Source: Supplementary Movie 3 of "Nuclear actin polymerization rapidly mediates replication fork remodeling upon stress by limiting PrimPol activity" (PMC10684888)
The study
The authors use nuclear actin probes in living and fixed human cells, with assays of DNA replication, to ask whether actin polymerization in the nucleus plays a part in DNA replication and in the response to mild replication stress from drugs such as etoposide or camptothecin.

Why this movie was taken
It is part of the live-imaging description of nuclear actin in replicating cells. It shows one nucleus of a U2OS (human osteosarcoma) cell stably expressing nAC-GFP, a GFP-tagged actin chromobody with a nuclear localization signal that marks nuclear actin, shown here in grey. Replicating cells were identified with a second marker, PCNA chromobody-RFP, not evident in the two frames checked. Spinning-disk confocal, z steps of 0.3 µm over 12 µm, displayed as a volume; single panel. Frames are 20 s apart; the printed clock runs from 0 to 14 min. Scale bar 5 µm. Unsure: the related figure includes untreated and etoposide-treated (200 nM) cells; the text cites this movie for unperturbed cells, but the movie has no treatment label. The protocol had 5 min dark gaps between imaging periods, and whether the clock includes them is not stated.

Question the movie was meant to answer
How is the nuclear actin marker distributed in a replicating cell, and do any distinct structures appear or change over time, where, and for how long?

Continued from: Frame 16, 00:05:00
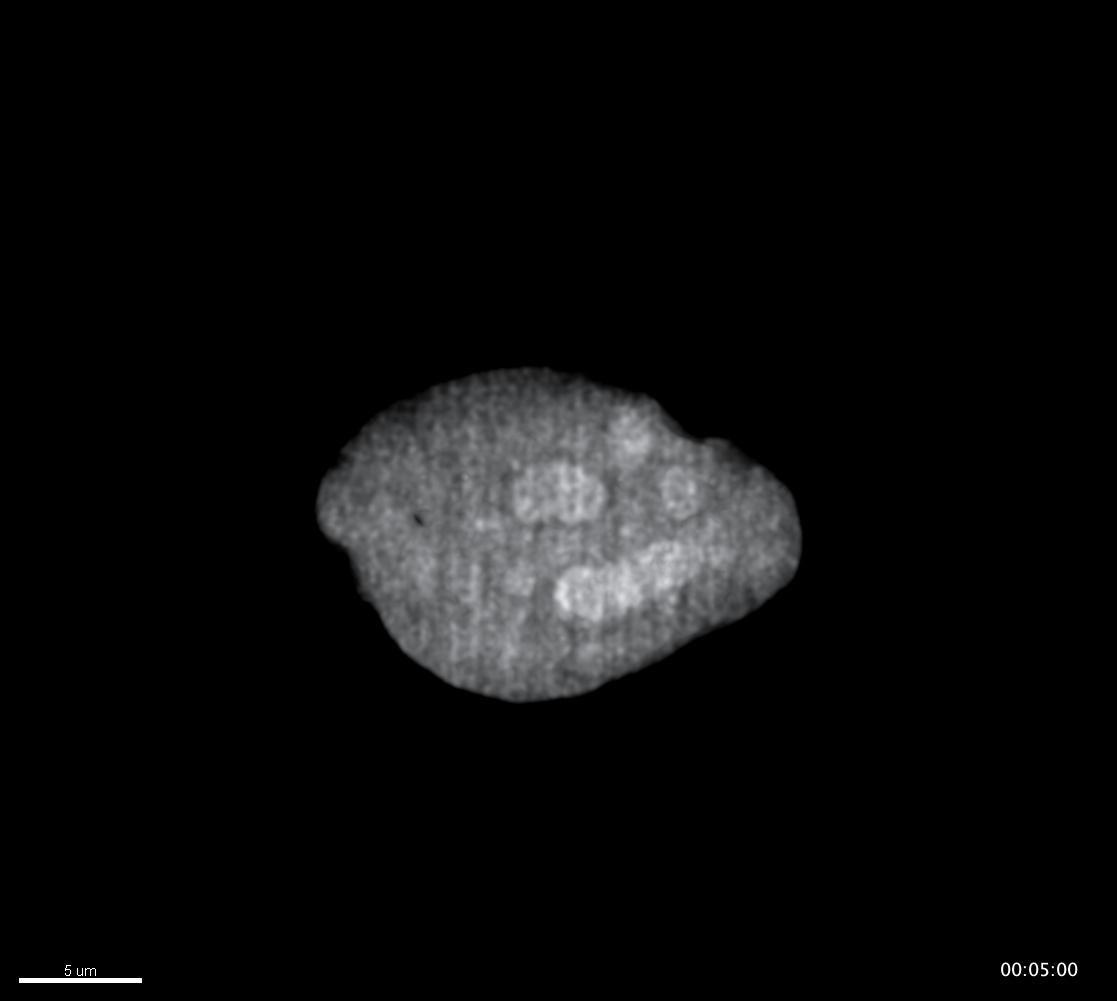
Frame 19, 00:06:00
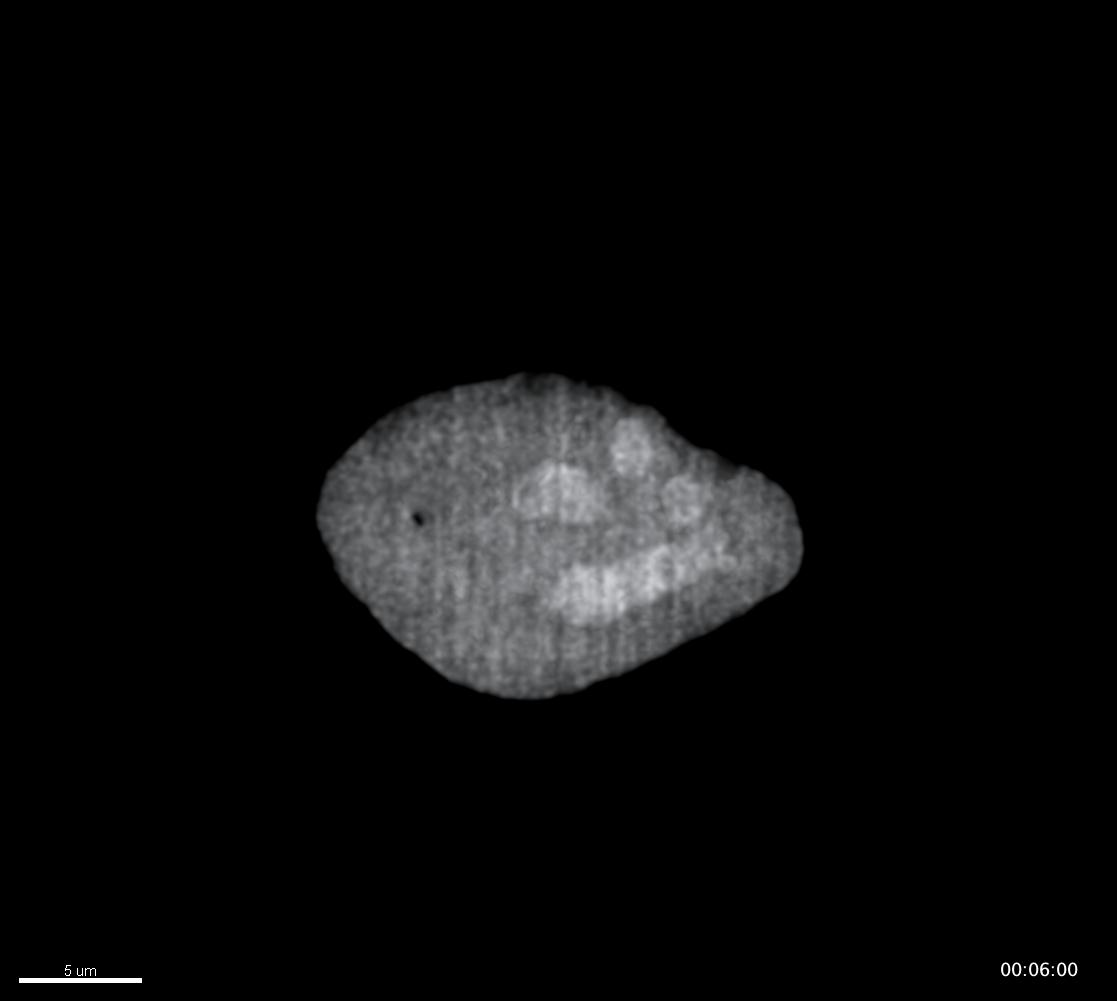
The nucleus breaks its quiet phase with another brief round of actin assembly, now near the border on the side away from the upper nucleoli. By 05:20 a gently curved nAC-GFP thread about 3 µm long had appeared there, crossing the striping, with a shorter bent streak farther along the same border. Only faint pieces of the thread remained at 05:40 and none at 06:00, again consistent with fragmentation and depolymerization. This site lies away from the main nucleoli, so nucleolar contact is not required for assembly. The patch beside the middle nucleolus stays near the same place through 05:40, about where a fainter one lay at 00:00, so it is more likely a small nuclear body than a filament cluster.

By 06:00 this patch and the smallest nucleolus have faded and the nucleoli look less crisp, so a shift in the visible layer could explain part of the loss.

The lobe at the pole rounds out by 05:40, while the opposite infolding stays 0.4-0.5 µm deep. The dark slit is a round hole about 0.6 µm wide again at 06:00. It could be an envelope invagination excluding the probe, or a rendering gap.

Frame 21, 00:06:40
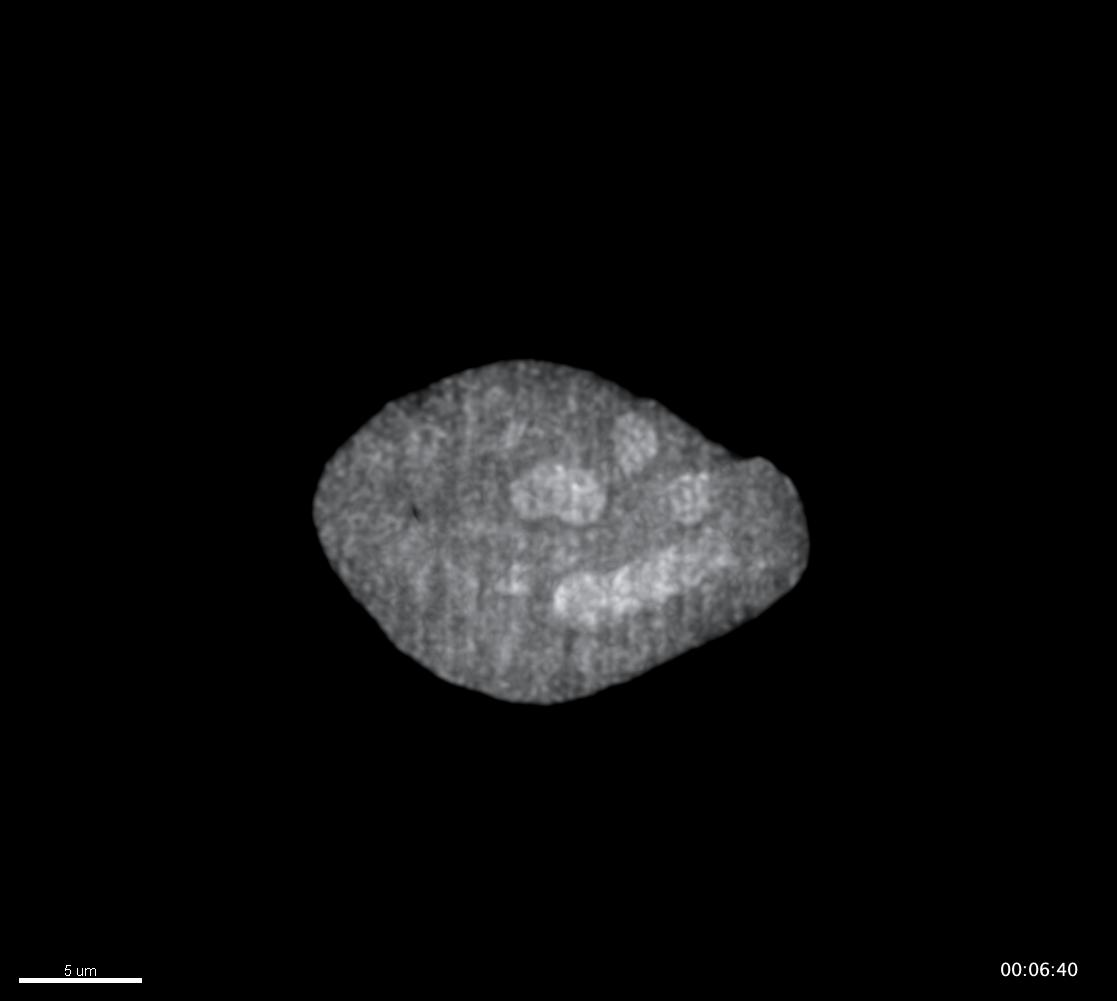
The nucleus starts another short bout of actin assembly, this time in the nucleoplasm between the middle nucleolus and the nearest border. At 06:20, nAC-GFP outlines a thread roughly 2.5-3 µm long, patchy but crossing the striping, with a shorter slanted one meeting or passing it. By 06:40 only one or two streaks of about 1 µm remain there, at a different angle, so the filaments have probably broken up, pivoted or been replaced.

The smallest nucleolus, hardly visible at 06:00 and 06:20, returns in its old place beside the blunt end of the large one. The other nucleoli sharpen again too, with the middle one clearly two-lobed, so their blurring at 06:00 was not lasting disassembly. Most of a roughly 6% increase in nuclear height comes in the same step, which suggests flattening or a focus change rather than growth, and means the threads' loss could be partly a loss from view. The infolding near the pole persists at about 0.5 µm. The dark hole narrows to a slit in the same step, so its apparent size also follows the visible layer.

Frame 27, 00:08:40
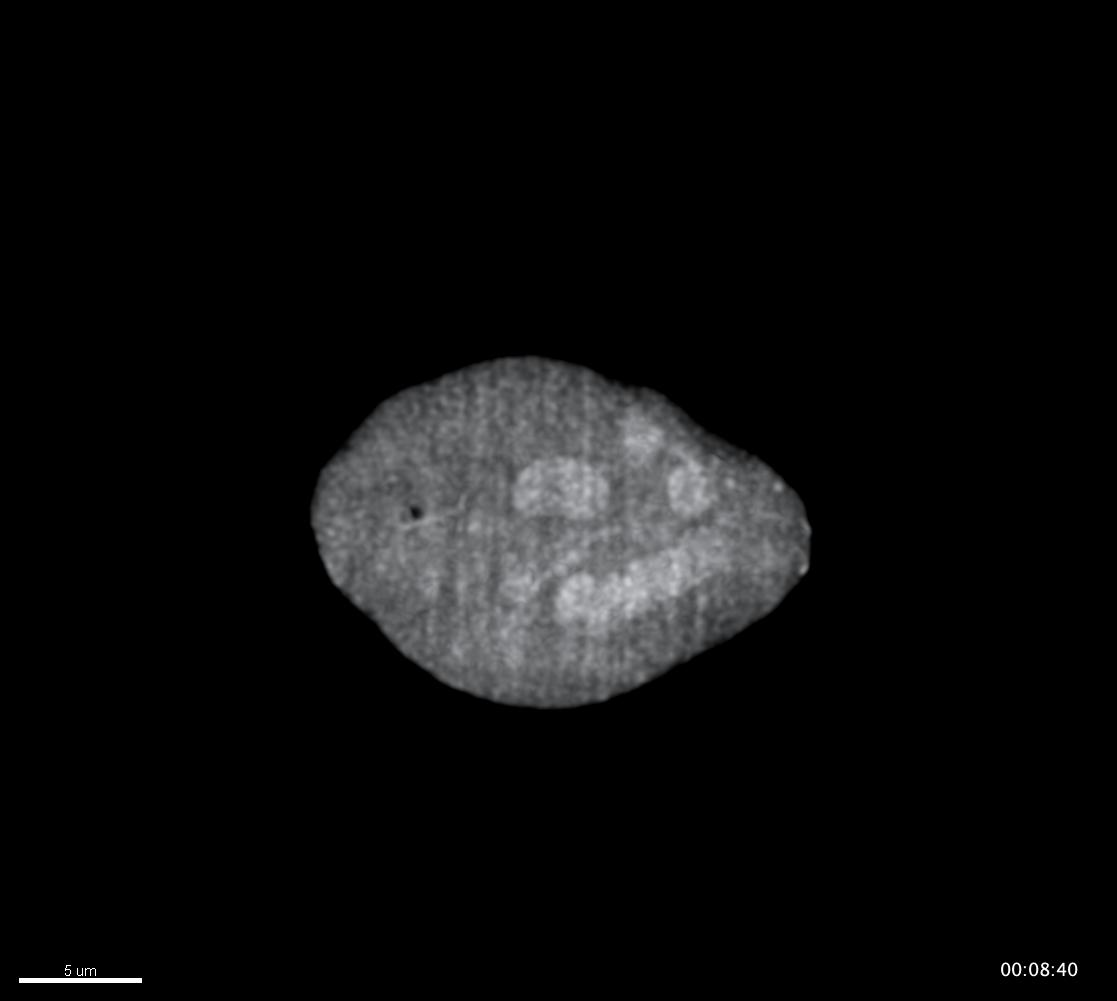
The nucleus assembles another long actin filament, dismantles it within about 40 s, then starts a new bout at several sites. At 07:00 no thread is clear; by 07:20 a curved nAC-GFP thread about 7 µm long runs from near the border to the middle nucleolus. As with the long thread at 01:00, one fast-growing end, several filaments joining or movement into view could produce it in 20 s. At 07:40 it is in pieces along the same path, the brightest about 2 µm long near the border, and by 08:00 none remains, which strengthens the case for severing.

By 08:40 a thread of about 3 µm passes the dark hole, a fainter line of 5-6 µm follows the large nucleolus, and a short streak joins the upper nucleoli. Bright points along the nearby pole could be small filament clusters.

The smallest nucleolus keeps its place and looks rounded at 08:20. The infolding shallows from 0.5 to 0.3 µm at 07:20 and the pole tapers, with no thread visible there at first. The slit widens to a round hole again, as it was from 01:00 to 04:20; these reversible changes do not separate an envelope invagination from a rendering gap.

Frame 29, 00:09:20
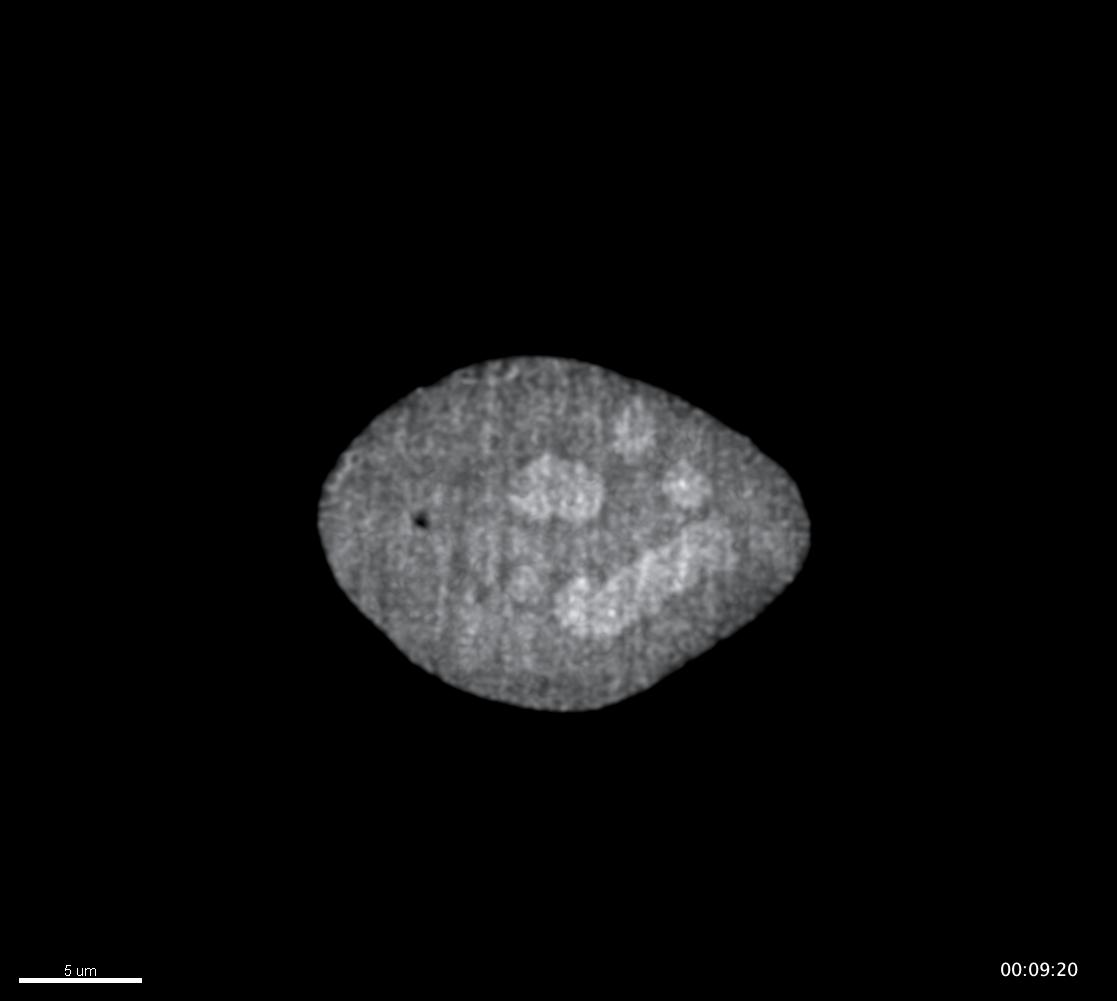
The nucleus takes down most of this bout of actin filaments within 20 s, while smaller ones form elsewhere. By 09:00 the line along the large nucleolus, the streak joining the upper nucleoli and the points at the nearby pole had gone, and the thread at the dark hole was down to a bright arc of 1-2 µm. New slanted streaks had appeared, one of up to about 3 µm between the hole and the nearest side of the border, and shorter ones between the large nucleolus and the opposite pole. Loss at separate sites in one step could reflect a nucleus-wide swing toward disassembly, such as more cofilin activity, but the new streaks show that assembly had not stopped.

Between 09:00 and 09:20 the whole nucleus changes together: the marker brightens by about 8%, the bends beside the upper nucleoli smooth out and the hole shifts about 0.5 µm. A focus shift or an uncounted dark gap fits this better than one biological event, so the disappearance of the remaining streaks cannot be timed. Small curved marks of 1-3 µm now lie at the border in two places away from the main nucleoli; they may be new filaments or wrinkles in the envelope. The hole outlasts its thread, so that filament was not holding it open.

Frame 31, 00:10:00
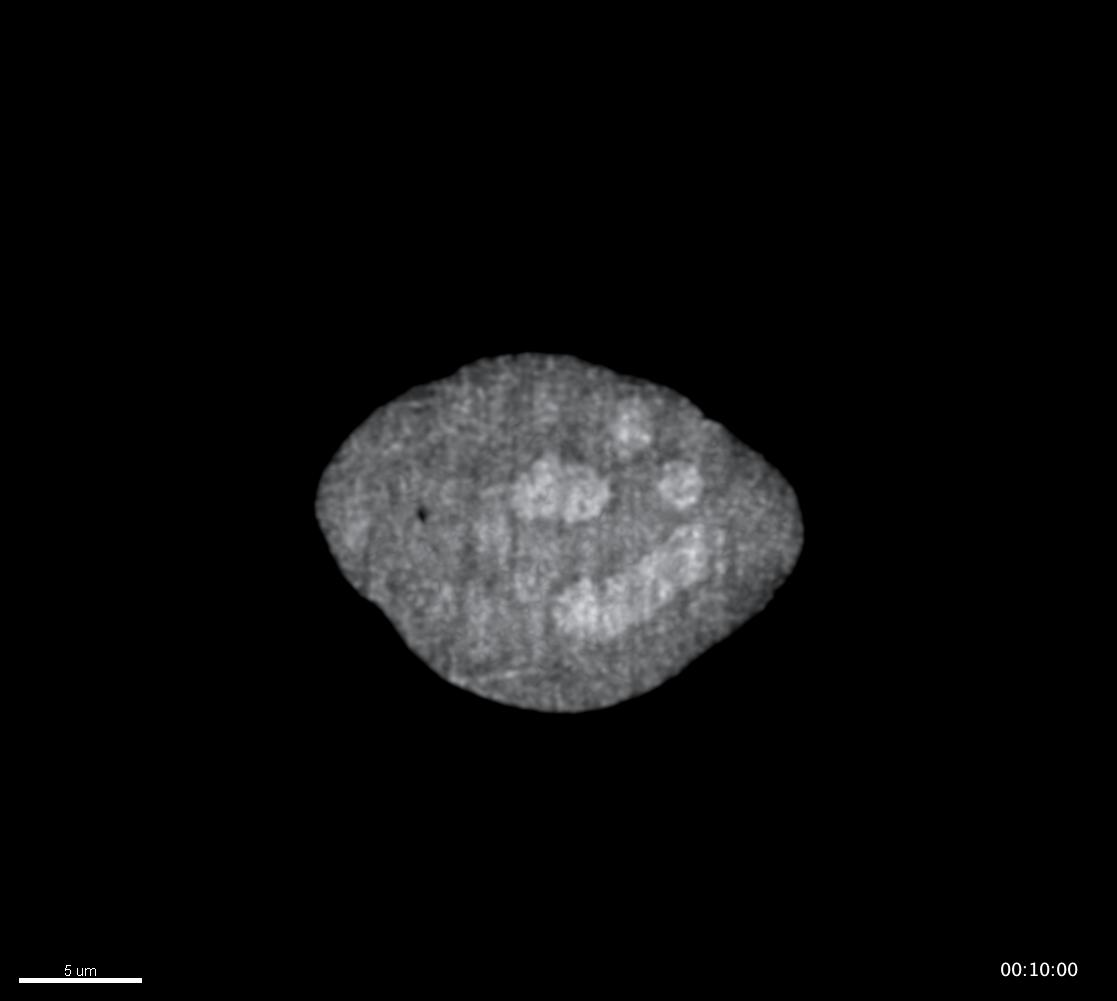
The nucleus starts another bout of actin assembly after a pause, this time anchored at or close to its envelope. At 09:40 there are only bright points near the smallest nucleolus. By 10:00 an nAC-GFP thread about 4 µm long runs inward from the border on the large nucleolus's side, crossing the striping. Growth from one end would need about 70-75 subunits per second, plausible for a formin. Its brighter end meets the border, so it may be nucleated or held there; emerin, an inner-membrane protein, can cap actin's pointed ends in vitro (PMC509406), but it is not tested here. Fainter streaks of 1-1.5 µm appear beside the middle nucleolus and near the opposite border.

The curved border marks from 09:20 are gone by 09:40, so they were brief whether filaments or wrinkles.

A shallow infolding, about 0.2 µm deep, becomes clear at 10:00, in the same step as this thread but about 4 µm from it. Their order is not resolved; the lack of contact again favours cytoplasmic force. The dark hole narrows but stays near the same place.

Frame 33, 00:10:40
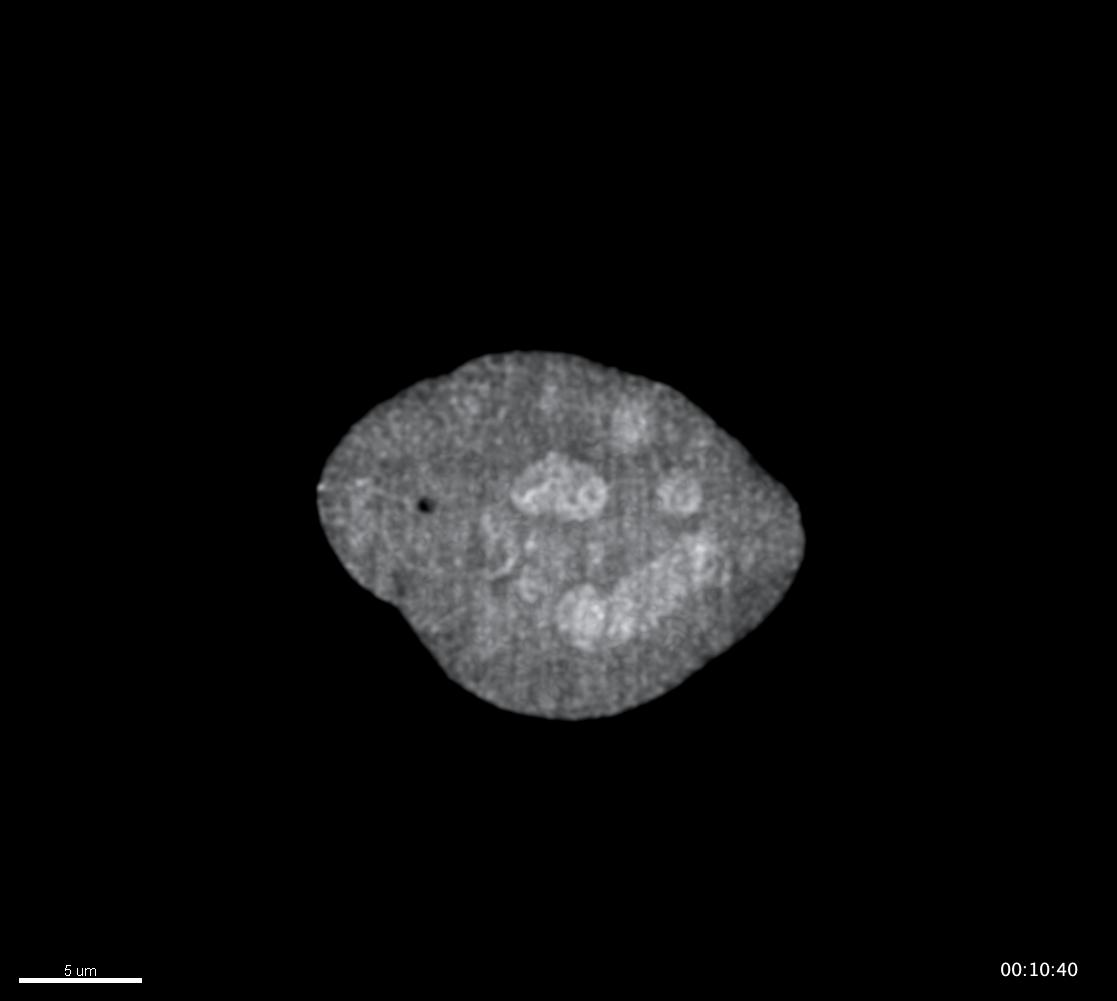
The nucleus clears its border-anchored filament within 20 s and then starts another bout deeper inside. No thread is clear at 10:20. By 10:40, a hooked nAC-GFP thread about 3 µm long curves through the nucleoplasm between the middle and large nucleoli, and a fainter line runs from near it toward the infolding side. Bright points were already there at 10:20, so the hook may have grown from a small filament cluster. Another faint line, roughly 4 µm long, runs from a bright point at the nearby pole to the dark hole. Both lines cross the striping.

The middle nucleolus now resolves into a ring about 1.2 µm wide and a curved bright band. This probably reflects its subcompartments seen more sharply, as polymerized actin inside it cannot be told from nucleolar probe enrichment. The blunt end of the large nucleolus stands apart as a rounded lobe.

The infolding becomes more angular, having persisted through 10:20 without a visible thread. The hole widens again but keeps its place, as an envelope invagination might.

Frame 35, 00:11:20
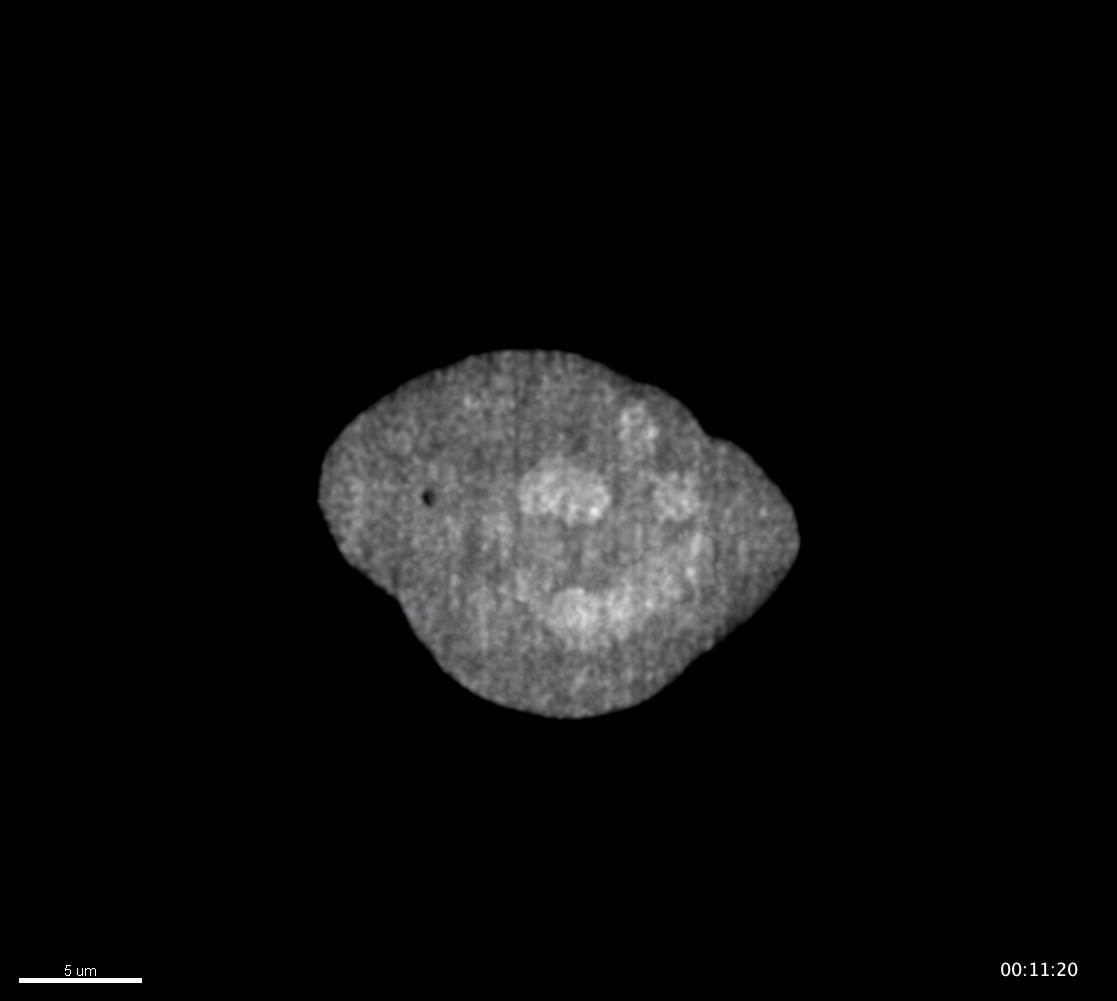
The nucleus dismantles this bout of actin filaments within about 40 s and enters another quiet phase. By 11:00 the hooked thread and the line to the dark hole are gone. Short slanted nAC-GFP streaks of up to about 2 µm lie between the hole and the nearby infolding, either new filaments or remnants that moved. A tapered spike about 1 µm long also projects from the middle nucleolus; it could be a filament meeting the nucleolus or a brief outward bulge of nucleolar material, and it runs nearly parallel to the striping. None of these is evident at 11:20, and the nucleoli look coarser, with the middle one's ring no longer resolved, so a changed visible layer may add to the loss.

The envelope bends inward again beside the upper nucleoli by 11:00, and the notch persists as the threads vanish. No visible thread reaches it, again favouring cytoplasmic force. The hole also persists, so it does not depend on the filament that reached it.

